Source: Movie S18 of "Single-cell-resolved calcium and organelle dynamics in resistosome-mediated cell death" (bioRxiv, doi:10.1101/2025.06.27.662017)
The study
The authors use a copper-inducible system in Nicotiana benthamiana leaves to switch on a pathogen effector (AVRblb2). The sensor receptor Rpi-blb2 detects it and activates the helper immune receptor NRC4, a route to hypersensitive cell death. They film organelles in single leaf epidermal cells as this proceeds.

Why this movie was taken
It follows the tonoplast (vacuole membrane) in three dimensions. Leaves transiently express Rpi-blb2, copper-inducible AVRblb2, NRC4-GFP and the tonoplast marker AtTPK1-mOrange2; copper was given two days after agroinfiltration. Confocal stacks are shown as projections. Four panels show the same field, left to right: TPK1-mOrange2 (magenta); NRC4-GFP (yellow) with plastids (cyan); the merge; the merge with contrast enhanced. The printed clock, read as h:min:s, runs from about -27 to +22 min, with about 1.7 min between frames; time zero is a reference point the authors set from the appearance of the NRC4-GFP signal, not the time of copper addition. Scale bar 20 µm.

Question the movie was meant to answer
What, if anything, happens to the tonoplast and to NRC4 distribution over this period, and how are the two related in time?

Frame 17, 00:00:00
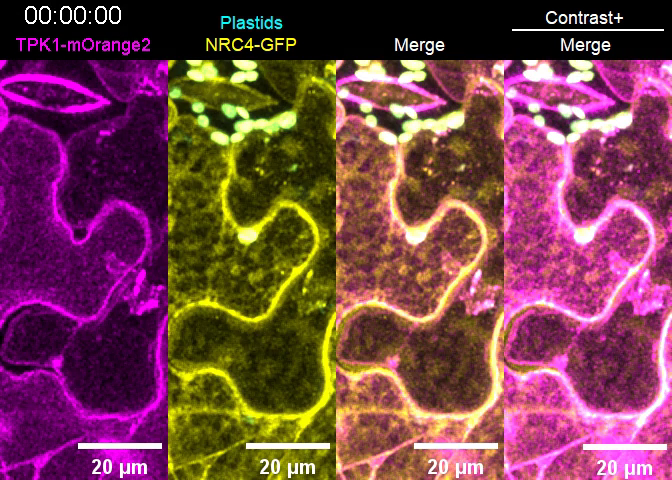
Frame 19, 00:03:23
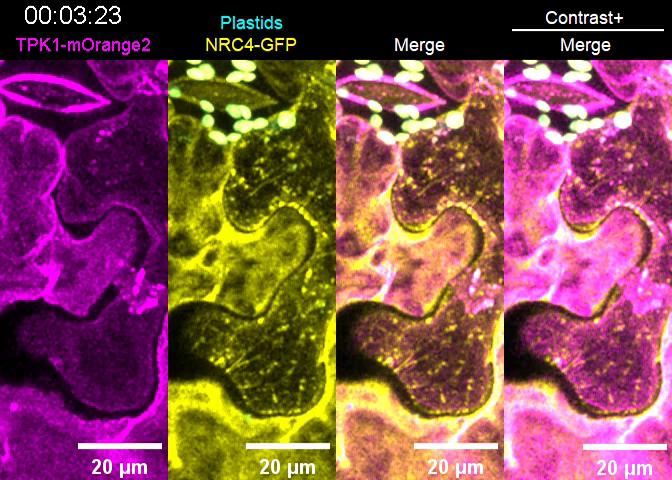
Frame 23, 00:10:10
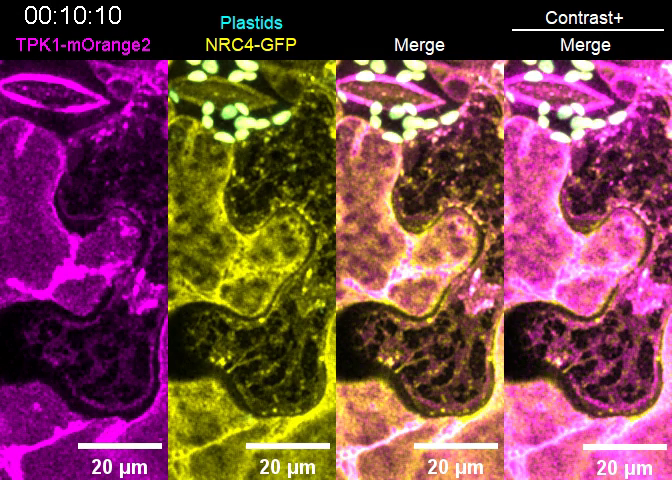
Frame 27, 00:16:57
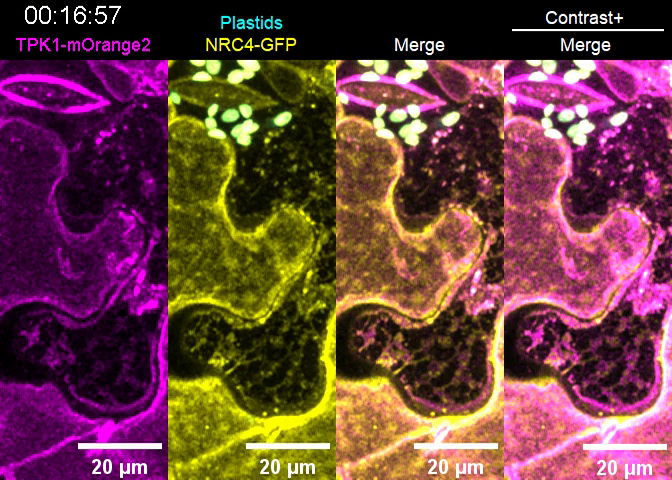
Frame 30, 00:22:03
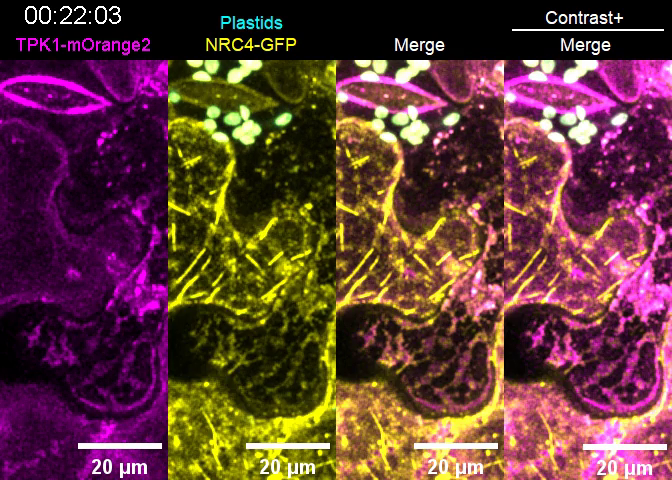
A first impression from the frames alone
NRC4 forms straight, locally co-aligned, immobile streaks rather than only puncta. Seen: streaks mostly 5 to 9 µm long appear within one interval, brighten as the haze between them dims, hold position, largely lack TPK1, and many run in a similar direction within one cell. Inference: a linear template may organise activated receptor, such as cortical microtubules, actin bundles, wall-aligned plasma-membrane folds or stretched ER-plasma-membrane contacts. The background does not predict linear assemblies. Folds made when the cell loses turgor would give the same picture without any ordered receptor assembly.

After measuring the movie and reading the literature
Activated immune receptor forms straight immobile streaks
When this plant immune receptor switches on it gathers into straight, fixed streaks as well as dots, which its authors already describe, and in one filmed cell the streaks partly follow lines where microtubules had just been.

The streaks are real, and the authors already describe them. What organises them in this movie is untested, because only the tonoplast and NRC4 are marked.

Seen: in 3 cells of this field NRC4 forms straight lines. In the one measured, the enclosed neighbour, NRC4 on the later streak pixels against their flanks rises from 119/90 to 210/77 between frames 27 and 30, while the tonoplast marker stays level with its flanks. Line-like objects go from 2 to 21 and then 28. Brightness dropped in both channels just before, so the suddenness may be partly optical. Sixteen hand-traced streaks have a median length near 4.8 µm, slightly under the first reader's range. They hold within 0.24 µm between the last two frames, after a mostly common 0.5 µm shift. Five are parallel in one corner; the automated list finds no cell-wide direction.

Straight streaks appear in 3 of 4 other wild-type movies opened (S3, S4, S13); S16 shows a branched network. The one 3A movie, S1, shows only dots.

Template: in one S13 cell, the microtubule pattern before activation predicts later NRC4 lines, correlation 0.29 against 0.03 +/- 0.03 for large shifts, after the microtubule signal has gone. But 68% of NRC4 ridge pixels lie off microtubule ridges, NRC4's own earlier pattern also predicts the later one (0.24), and in a second microtubule cell, Fig. 5C, NRC4 makes a network instead. I hold the microtubule reading at 0.55 for this cell.

Folds remain possible at about 0.15. FM4-64 in S16 gains a faint copy of the NRC4 network (ridge correlation 0.49 after, -0.01 before), though at contrast 1.19 against 4.9, and bleed-through cannot be excluded. Free mRFP in S4 lacks matching thin lines by eye, but a band near one streak makes that test imperfect. No movie opened pairs a membrane marker with straight streaks.

The preprint reports immobile puncta and filaments, unlike 3A, plots them in Fig. 2, and says filaments arose where microtubules had been, relationship unclear (Fig. S9). Fig. S11D shows streaks in this very movie under a caption naming puncta. The nearest other paper opened, PMC9975940, reports NRC2 membrane puncta. What is left is a number for one cell's overlap, so interest is low.

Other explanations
1. Plasma-membrane folds, about 0.15. For: FM4-64 in S16 carries a faint copy of the NRC4 network after activation (ridge correlation 0.49, local contrast 1.19) that was absent before (-0.01, 1.02); a check. That may be GFP bleed-through, chroma blur of the video or real membrane. SOBIR1 also redistributes with NRC4 (Fig. 6C). Against: the FM4-64 contrast is far below NRC4's 4.9. The direct test, a membrane marker in a cell with straight streaks, was not found; S16 has a network.
2. Trapped cytosol, about 0.08. For: in S4 a band of mRFP lies near one streak, the lobe contrast is 1.5 for mRFP against 3.5 for NRC4, and ridge correlation is 0.20 after against 0.28 before activation. Against: the thin NRC4 lines have no thin mRFP copies by eye. One cell; not decisive.
3. Actin bundles, about 0.1. Fig. 5A shows bundles just before activation and an NRC4 streak not along them in the frames shown. S11 not opened, so not measured.
4. ER-plasma-membrane contacts, about 0.04. ER is a mesh that turns to dots at time 0 (Fig. 6A); contact sites were not marked.
5. Aggregation of overexpressed wild-type protein without a template, about 0.08. 3A gives dots only, which argues against a pure tag effect.

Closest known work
The source preprint itself: same protein, trigger and filaments.
Nearest paper opened: PMC9975940 (passages): activated NRC2-EEE relocates into plasma-membrane-associated puncta. Same receptor family and relocation; the passages returned describe no receptor filaments.
PMC10410763 (passages): NRG1.1 forms plasma-membrane puncta and NRC4 puncta are cited; no receptor filaments or microtubules in the passages returned.
PMC12310787 (abstract only): microtubule-bound metacaspase 5 in hypersensitive response; other protein and system.
Duggan et al. 2021 (known from the reference list; not opened): NRC4 relocalises on activation.
Left as new beyond the preprint: only the lagged overlap number in one S13 cell and the streaks in unplotted cells of S18, both extensions of what the preprint states.

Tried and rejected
A Hessian object detector counted edges and merged objects (7-16 in every frame), so its counts and lengths were dropped; its intensity and correlation values were kept. An earlier script failed. Whole-panel S16 comparison was dominated by cell edges and replaced by local contrast with a pre-activation control. The S3 against S1 elongation count (3 of 5 against 4 of 54) is not used, because S3 had five objects and S1 was in pixels; absence of filaments in S1 rests on viewing. Cell-wide alignment was not found by the automated list. Bleed-through from TPK1 and from MAP4 were tested and rejected; bleed-through of GFP into FM4-64 could not be separated from a real change.

